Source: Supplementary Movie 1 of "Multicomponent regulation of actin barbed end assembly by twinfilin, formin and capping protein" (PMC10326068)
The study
The authors use purified proteins, not cells, in microfluidic chambers under TIRF microscopy to test how formin (mouse mDia1), capping protein and twinfilin act together at the barbed end of actin filaments.

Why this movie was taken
It is the control, without capping protein or twinfilin. Formins fixed to the coverslip nucleate filaments from 1 µM rabbit muscle actin (15% Alexa-488 labelled) and 0.5 µM profilin, and hold them by the barbed end. The flow is then switched to unlabelled actin with profilin (1 µM and 4 µM, then 0.2 µM and 0.7 µM). Only the labelled actin made in the first step is fluorescent (presumably the cyan signal); actin added later is unlabelled and the formins are not shown. It is not stated which of these steps the movie covers, or the flow direction. Single panel, 72 frames; the printed clock runs 00:00 to 05:55 (apparently min:s, so about 5 s per frame). Scale bar 5 µm.

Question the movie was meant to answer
How do the labelled filament segments behave over time, in position and in presence, when only profilin and actin are supplied?

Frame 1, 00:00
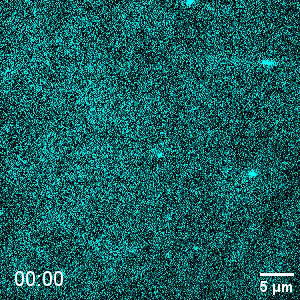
The system is a minimal actin-assembly machine built from purified proteins. mDia1 formins fixed to the coverslip nucleate filaments and stay on the barbed end while it grows. In other work, the FH2 dimer is known to step along with each added subunit, while the FH1 domains capture profilin-actin and deliver it to that end. Because the formin is anchored, new subunits enter at the surface and push older actin away, with the free pointed end trailing downstream in the flow. Once the supply switches to unlabelled actin, a labelled segment should therefore act as a passive tag: its displacement reports elongation at the formin, and its sudden loss would report formin detachment or filament breakage. Without capping protein or twinfilin, this control sets the baseline for both.

At 00:00 almost no filament is resolvable. A diffuse, grainy signal fills the field, with a few compact bright spots and one streak roughly 2 µm long. The haze probably comes from labelled monomers still in solution, which would place this frame at or near the labelled nucleation step, though weak signal stretched by the display could look similar. The spots may be very short filaments or adsorbed actin clumps; one frame cannot show growth or formin attachment.

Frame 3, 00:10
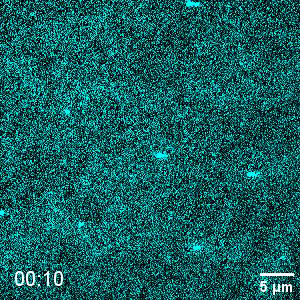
The immobilised formins now appear to be nucleating and elongating labelled filaments. Several compact spots stay in place and stretch into short streaks along one shared axis, presumably the flow axis. The central one and the one at the field edge go from about 1 µm to about 2 µm in 10 s, and a previously faint site brightens. A few new spots also appear, as expected if formins start filaments at different times. This makes short filaments a better reading than adsorbed clumps for the spots that lengthen.

Roughly 0.05–0.1 µm/s would be some 20–40 subunits per second at 2.7 nm each, plausible for mDia1 fed profilin-actin at this concentration. Blur and noise make that only a rough estimate.

The 2 µm streak noted at 00:00 is gone by 00:05, so it was probably a drifting, detached or briefly stuck filament. The continuing haze and the gain in labelled length suggest that labelled actin is still being supplied.

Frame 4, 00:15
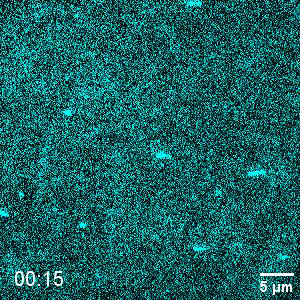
The anchored formins are probably still assembling labelled actin, because filaments lengthen while staying at their sites. The clearest goes from about 2 to nearly 3 µm in 5 s, while others gain a few tenths of a micrometre, near the limit of blur. The extension is largely one-sided: one end stays roughly in place while the far ends advance in the same direction. This fits a tethered filament drawn out by flow, and suggests which end is held at the formin.

The geometry alone does not show where subunits enter. Insertion at an anchored barbed end and growth at a free barbed end both push the far end outward. Profilin-actin adds poorly at pointed ends, which favours a growing barbed end, but only a switch to unlabelled actin would show whether it is the held one.

A few faint new spots appear, possibly late nucleation. The haze persists, so there is no clear sign of the switch yet.

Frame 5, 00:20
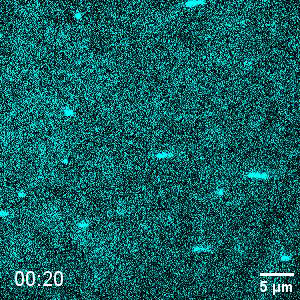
The anchored formins are probably still feeding labelled actin into their filaments, now at roughly similar speeds across sites. The longer filaments each gain about 0.4–0.6 µm in 5 s, and the longest reaches just over 3 µm. That is about 0.1 µm/s, or 30–45 subunits per second, at the upper end of the earlier estimate. Blur is still a large part of each measurement.

The longest filament also changes tilt: its far end shifts sideways by roughly half a micrometre while its near end hardly moves. This is what a filament held at one point should do as thermal motion and flow swing its free end, and it strengthens the case for a single tether. It still does not show which end takes up subunits.

Nucleation looks staggered. A faint site near the upper edge becomes a distinct spot, and another spot appears where none was clear, although it could be adsorbed actin until it lengthens. The haze persists, so labelled monomer is probably still present.

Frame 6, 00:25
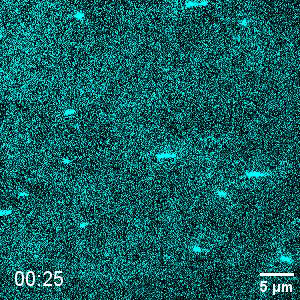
The anchored formins probably continue to elongate labelled filaments, though this step is less uniform than the last. The central filament and the one at the field edge each gain about 0.4–0.5 µm while the central one's near end stays put, again roughly 30–40 subunits per second. Several short ones gain little or change within blur.

Two filaments fade toward their free ends: the longest, now about 3.5–4 µm including its faint tail, and one lower in the field that gains no clear length. A filament held at one end can swing away from the glass, where TIRF excites it less, so a dim tip more likely means height fluctuation than lost subunits. The longest also swings back in line with the flow, as a single tether predicts.

A compact spot appears near the upper edge where none was clear, perhaps another late nucleation; lengthening would separate it from adsorbed actin. The haze persists, and no dark gap opens at the anchored ends, so there is still no sign of the switch.

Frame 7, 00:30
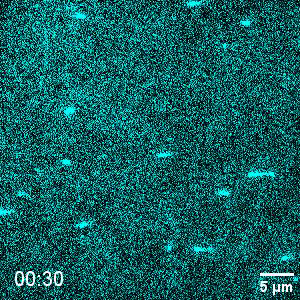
The anchored formins probably keep elongating most filaments, and this interval helps explain last frame's dim tips. The longest filament's faint tail is bright again, its far end about 0.6 µm further on. The lower filament that had seemed stalled now shows a clear body nearly 3 µm long. Both fit free ends that swung away from the glass and came back, rather than ends that lost subunits.

Two other filaments look shorter: the central one by about 0.5 µm and the one at the upper edge by nearly 1 µm. Losing that by depolymerisation in 5 s would take roughly 200–350 subunits, far faster than pointed ends are known to shed them, so a lifted tip is likelier, though breakage near the tip is possible.

Several short filaments lengthen by a few tenths of a micrometre, including the late-appearing one near the upper edge, which favours nucleation there. One compact spot rounds up without lengthening and may be an aggregate or a filament pointing off the surface. The haze persists.

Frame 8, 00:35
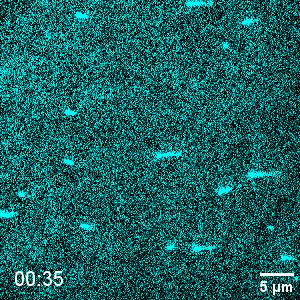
The anchored formins probably kept assembling labelled actin throughout, and the two filaments that looked shorter at 00:30 had most likely not lost any. The central filament now reaches nearly 4 µm and the one at the upper edge about 4 µm. Gaining 1.4–1.8 µm in 5 s would need over 100 subunits per second, but measured from 00:25 each gained only about 0.9 µm in 10 s, or some 30–35 per second, matching the other filaments. Tips that lifted from the glass and settled back explain this; breakage near the tip now looks unlikely.

The longest filament again has a dim tail, bringing it to almost 5 µm, while its near end holds still.

The spot that rounded up last frame is now a short, slightly tilted streak, which favours a filament changing orientation over an aggregate. A small spot appears toward the lower right, possibly a late nucleation. With haze persisting and no dark gap at the anchored ends, the switch is still not evident.

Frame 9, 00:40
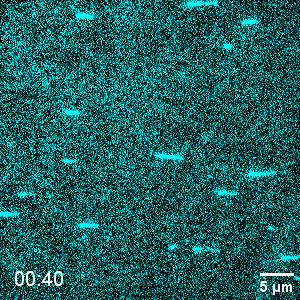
The anchored formins probably keep elongating labelled filaments at most sites. The far ends of many filaments advance about 0.5–0.8 µm in 5 s while the near ends barely move, roughly 35–60 subunits per second before allowing for blur and swinging tips. One short filament near the left edge roughly doubles to about 2.4 µm with a dim tail, too much for growth alone, so part of it was probably out of focus or lifted before.

The central filament and the shorter one toward the lower right both swing their far ends across the flow axis, while another short filament tilts the opposite way. Independent thermal swinging about single tethers explains this better than a change in flow.

The longest filament is an exception. Its dim tail is no longer visible, and its bright far end sits about where it was at 00:30, leaving it near 4 µm long while its neighbours have grown. Its formin may have slowed or paused; a tip that grew and then lifted, or broke off, could also look like this. The lower filament's outer half is dim again. With haze persisting, the switch is still not evident.

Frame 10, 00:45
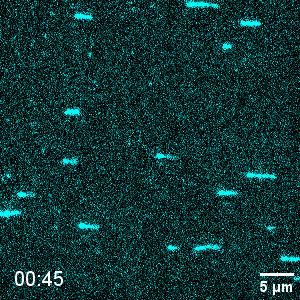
Labelled monomer has probably been washed out of the chamber, the first evidence of the switch to unlabelled actin. The haze falls sharply within 5 s while the filaments stay bright, as expected if free actin is exchanged and polymer stays bound. A display or focus change could contribute, but filaments hidden before do not appear in numbers, and the known ones do not fade together.

The near ends still sit at their sites to within about 0.3 µm, with no consistent downstream shift. Far ends mostly advance only 0.1–0.3 µm, less than the roughly 0.5 µm per frame seen earlier. The exchange therefore probably came late in the interval, perhaps with a brief slowing as monomer was replaced. If the formins now insert unlabelled actin, dark gaps should open there next.

The central filament's outer part is dim, but the lower filament's outer half is bright again, supporting lifting tips over subunit loss. No established filament detaches.

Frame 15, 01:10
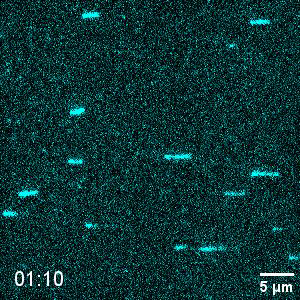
The anchored formins are now most likely adding unlabelled actin at their held ends. This points to the held end as the growing one, which was unresolved earlier. Most labelled segments move downstream as fixed-length tags: near and far ends advance together by about 0.6–1.4 µm in 25 s, leaving dark gaps behind. Faint spots on the glass stay put meanwhile, so this is not stage drift.

That is roughly 9–20 subunits per second, below the earlier 30–40. In other work mDia1 adds about 44 per second from 1 µM actin with 4 µM profilin [PMC4660058], so a lower monomer supply, possibly the 0.2 µM actin step, fits better, though the movie does not identify the solution.

Not every filament starts together. The 4 µm one on the right holds both ends still until about 01:00 and only then moves off. One near the left edge has not moved by 01:10. Their formins may be paused, or the filaments may be stuck to the glass near the anchor.

The filament at the upper edge has moved about 0.5 µm and is still bright at 00:55, then vanishes by 01:00. Detachment or breakage is likely, but swinging out of view is possible. The central filament's outer part recovers by 00:50, so it had dimmed by lifting.

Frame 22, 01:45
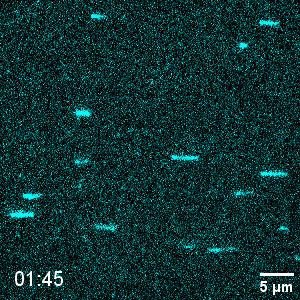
The anchored formins are probably still inserting unlabelled actin processively, carrying most labelled segments steadily downstream. In 35 s most move about 0.7–1.5 µm, equivalent to 7–15 subunits per second, perhaps slightly slower than in the last interval. The central and upper-right segments keep their lengths within blur, so the actin already built is translated without measurable shortening at its free end.

This speed is well below the labelled step and closer to what 0.2 µM actin should support than 1 µM. The twofold spread among moving filaments suggests that formins differ in rate.

The filament near the left edge that had not moved by 01:10 stays put until about 01:30, then covers roughly 0.7 µm in 15 s, as fast as its neighbours. That looks like a real stop followed by release, not slow elongation: either its formin paused, or the filament was stuck beside its anchor.

No established filament detaches. One left-edge segment almost disappears at 01:30 and is bright again by 01:35, while the lower-left segment's outer part recovers by 01:15. Both fit lifting from the glass, so only lasting loss should count as detachment or breakage.

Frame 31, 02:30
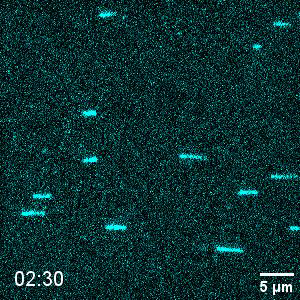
Most anchored formins probably keep inserting unlabelled actin. In 45 s the labelled segments move about 0.6–2.1 µm downstream, equivalent to some 5–17 subunits per second. The average is close to the previous interval's, so the suspected further slowing does not continue. Neighbouring segments still move at different speeds, as formins working at individual rates would cause.

One right-hand segment, about 3 µm long, is an exception: it makes almost no headway from about 01:50 to 02:25, then starts to advance again. It flickers but stays in place, so the link to its anchor held. With no capping protein supplied, a stop of this kind must come from the formin itself or from the filament sticking to the glass.

The central and farthest-right segments each stay about 4 µm long, so older actin is again carried along without measurable loss.

Several segments dim separately and recover: the central one nearly disappears at 02:10, and two on the left fade at 02:15 and 02:20. Each returns farther along its track, so formin and filament remained connected while the segment probably swung off the glass.

The small segment near the lower edge is last clear at 02:15 and is not distinct at 02:20 or 02:30. Detachment or breakage is possible, but lifting is not excluded.

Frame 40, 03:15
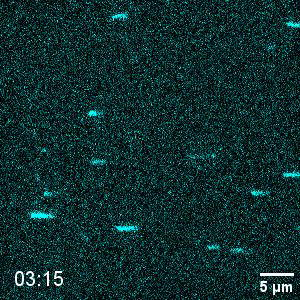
The anchored formins most likely keep adding unlabelled actin without lasting pauses. Over 45 s the labelled segments move roughly 0.9–2.3 µm downstream, or about 7–19 subunits per second, much as in the last interval or slightly faster. Filaments still differ about twofold, with those in the left half tending to lag.

The small segment near the lower edge corrects the 02:30 note's suspicion of detachment or breakage: it reappears by 02:40 and then moves on with the others, so it had probably lifted.

Flicker is now common. The central segment almost vanishes at 02:45, is bright at 02:50 and is faint again by 03:10, while one left-hand segment nearly disappears at 03:00 and returns. The growing dark tether probably gives the labelled part more freedom to leave the TIRF field. Recovery to full brightness argues against bleaching or subunit loss in those filaments. No established filament is clearly lost, though right-hand segments are starting to be carried out of view, which should not be counted as detachment.

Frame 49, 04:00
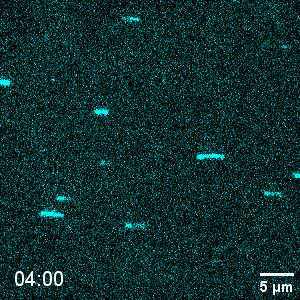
The anchored formins most likely keep inserting unlabelled actin at a steady pace, with no lasting pause in this interval. Over 45 s the labelled segments move about 0.9–2 µm downstream, equivalent to some 7–16 subunits per second, close to the last interval. The fastest and slowest still differ about twofold, and one left-hand segment is now among the fast ones, so the lag on that side probably reflects individual formins rather than their location.

The central segment, faint at 03:15, is bright by 03:30 and at 04:00, still about 4 µm long, so its pointed end has lost no measurable actin. The pair near the lower edge brightens at 03:45, fades at 03:50, is bright again at 03:55 and absent at 04:00. Changes this quick fit lifting far better than detachment.

A segment enters from beyond the upstream edge: faint there from 03:30, bright by 03:50, with its far end advancing about 1 µm or slightly more by 04:00, much like the others. With labelled monomer apparently washed out, new nucleation is unlikely. This is most simply an older filament held by a formin outside the field and carried in as unlabelled actin is added behind it. The upper-right segment leaves the field.

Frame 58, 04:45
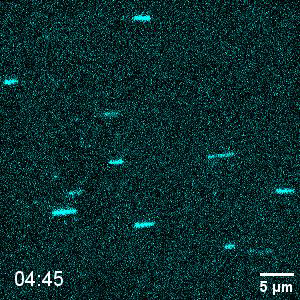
The anchored formins most likely keep inserting unlabelled actin without lasting pauses. Over 45 s the labelled segments move about 1–2 µm downstream, or some 8–16 subunits per second, matching the previous interval. The central segment is still about 4 µm long, so its older actin is again carried along without measurable loss.

The pair near the lower edge, absent at 04:00, is back from 04:05 and farther along its track by 04:45, confirming that it had lifted rather than detached. The segment that entered from upstream advances about 1 µm and, after fading out around 04:30, returns, as expected of a filament still held by a formin outside the field.

Several segments now tilt the same way, unlike earlier independent swings, so a slight change in flow may be steering the tethers. Two right-edge segments leave the field, which is transport rather than clear detachment.

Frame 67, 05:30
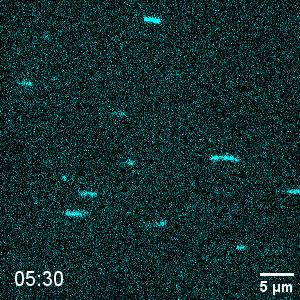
Most anchored formins probably keep inserting unlabelled actin at much the same pace. Over 45 s most labelled segments move about 1.1–2.2 µm downstream, or some 9–18 subunits per second.

The 4 µm segment right of centre is now an exception, gaining only about 0.4–0.7 µm, nearly all of it before 05:00. From then to 05:30 both ends stay within about 0.2 µm, although it had been moving normally until 04:45. It vanishes at 05:15 and is back by 05:20 in nearly the same place, so it is not simply stuck to the glass throughout. Its formin has probably stopped, although brief sticking of the unlabelled tether could hide some growth. Its length is unchanged within blur.

The lower-left and lower-central segments disappear at 04:50 and return farther along, again consistent with lifting. The shared tilt at 04:45 did not last, which weakens the suggested flow change. The faint segment near the lower right is indistinct at the end, so lifting cannot yet be separated from loss.

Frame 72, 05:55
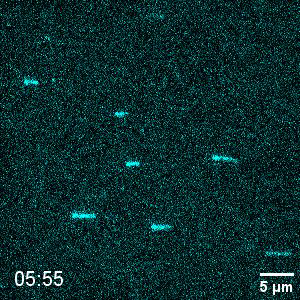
Most anchored formins probably keep inserting unlabelled actin to the end of the movie. In 25 s most labelled segments move about 0.7–1.1 µm downstream, roughly 10–16 subunits per second, as before. The upper-central one gains only about 0.4 µm.

The 4 µm segment right of centre makes no measurable advance, yet its far end swings from one side of the flow axis to the other. The labelled part is therefore free, so the formin has probably paused, or the dark tether is stuck upstream.

The faint lower-right segment is bright again at 05:35, so it had lifted rather than been lost. The small one beside it comes and goes, and with a left-hand segment is not distinct at 05:55. The segment near the upper edge, bright at 05:40, is barely visible from 05:45. Lifting is likely for all three but unproven.

Overall, with profilin-actin alone, most labelled segments are carried downstream at near-constant length, though a few filaments stopped for tens of seconds, and all but this last one moved again. Only the upper-edge filament lost near 01:00 looked like clear detachment or breakage.

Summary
Purified mDia1 formins, anchored to glass, build actin filaments from profilin-actin and most likely stay on the growing barbed ends. From 00:00 to 00:40 labelled filaments started at staggered times and mostly lengthened in one direction, at roughly 30–45 subunits per second, close to the 44 reported for mDia1 at 1 µM actin with 4 µM profilin [PMC4660058]. At 00:45 the haze of labelled monomer dropped, most likely marking the switch to unlabelled actin. By 01:10 most labelled segments were moving downstream as fixed-length tags, each leaving a dark gap, as expected if new, invisible actin enters at the held end. Spots fixed to the glass stayed put.

This continued to 05:55, mostly at about 7–18 subunits per second, which fits 0.2 µM actin better than 1 µM. Four filaments stopped for some 25–55 s or more, and three of these restarted. Segments often dimmed and returned farther along their tracks, so the formin–filament link probably persisted while the labelled part lifted from the glass. One filament disappeared at 00:55–01:00.

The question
With only profilin and actin supplied, labelled segments move downstream, keep their length and mostly persist. The lower-central segment shows this best: it moves about 5.7 µm between 00:45 and 03:15, and about 5.2 µm more by 05:55, staying near 3 µm long. The movie answers the position part clearly, with the reservation that motion is not unbroken in every filament.

It answers presence only partly. Flicker, exit from the field and segments not distinct at 05:55 leave a few fates unknown. The filament missing by 01:00 probably detached or broke, but lay at the field edge and could have swung out of view. Formins and new actin are invisible, so continued attachment is inferred. The 1 µM unlabelled step is not evident: in the companion movie with capping protein the loss of haze is followed by some 20 s of much faster transport, which is absent here.

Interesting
1. Some filaments stop and restart without capping protein. The 4 µm filament on the right held still from about 00:30 to 01:00, one near the left edge from about 00:35 to 01:30, and a 3 µm right-hand one from about 01:50 to 02:25; the central filament stopped at about 05:00 and did not resume. Formins may pause, or filaments may stick to the glass. Sure of the stops, unsure of the cause. Such stops could be mistaken for capping. Test: label formin and the later actin in other colours, and vary surface passivation.

2. Individual formins may also have lasting speeds. One slow left-hand segment moves about 9 subunits per second in both halves of the movie, while the lower-central one moves about 12–14. But the filament near the left edge went from a standstill to about 15, so speed is not always fixed. Moderately sure. Test: track many filaments and compare anchoring chemistries.

3. No clear acceleration appears as the dark tethers grow: the typical rate is about 17 just after the switch and 9–15 afterwards. Longer filaments should feel more drag, and forces of 1–3 pN are reported to speed mDia1 with profilin (work cited in PMC5698482). The drag here may be too small. Low confidence, because rates are coarse. Test: step the flow rate at constant monomer supply and measure speed against filament length.

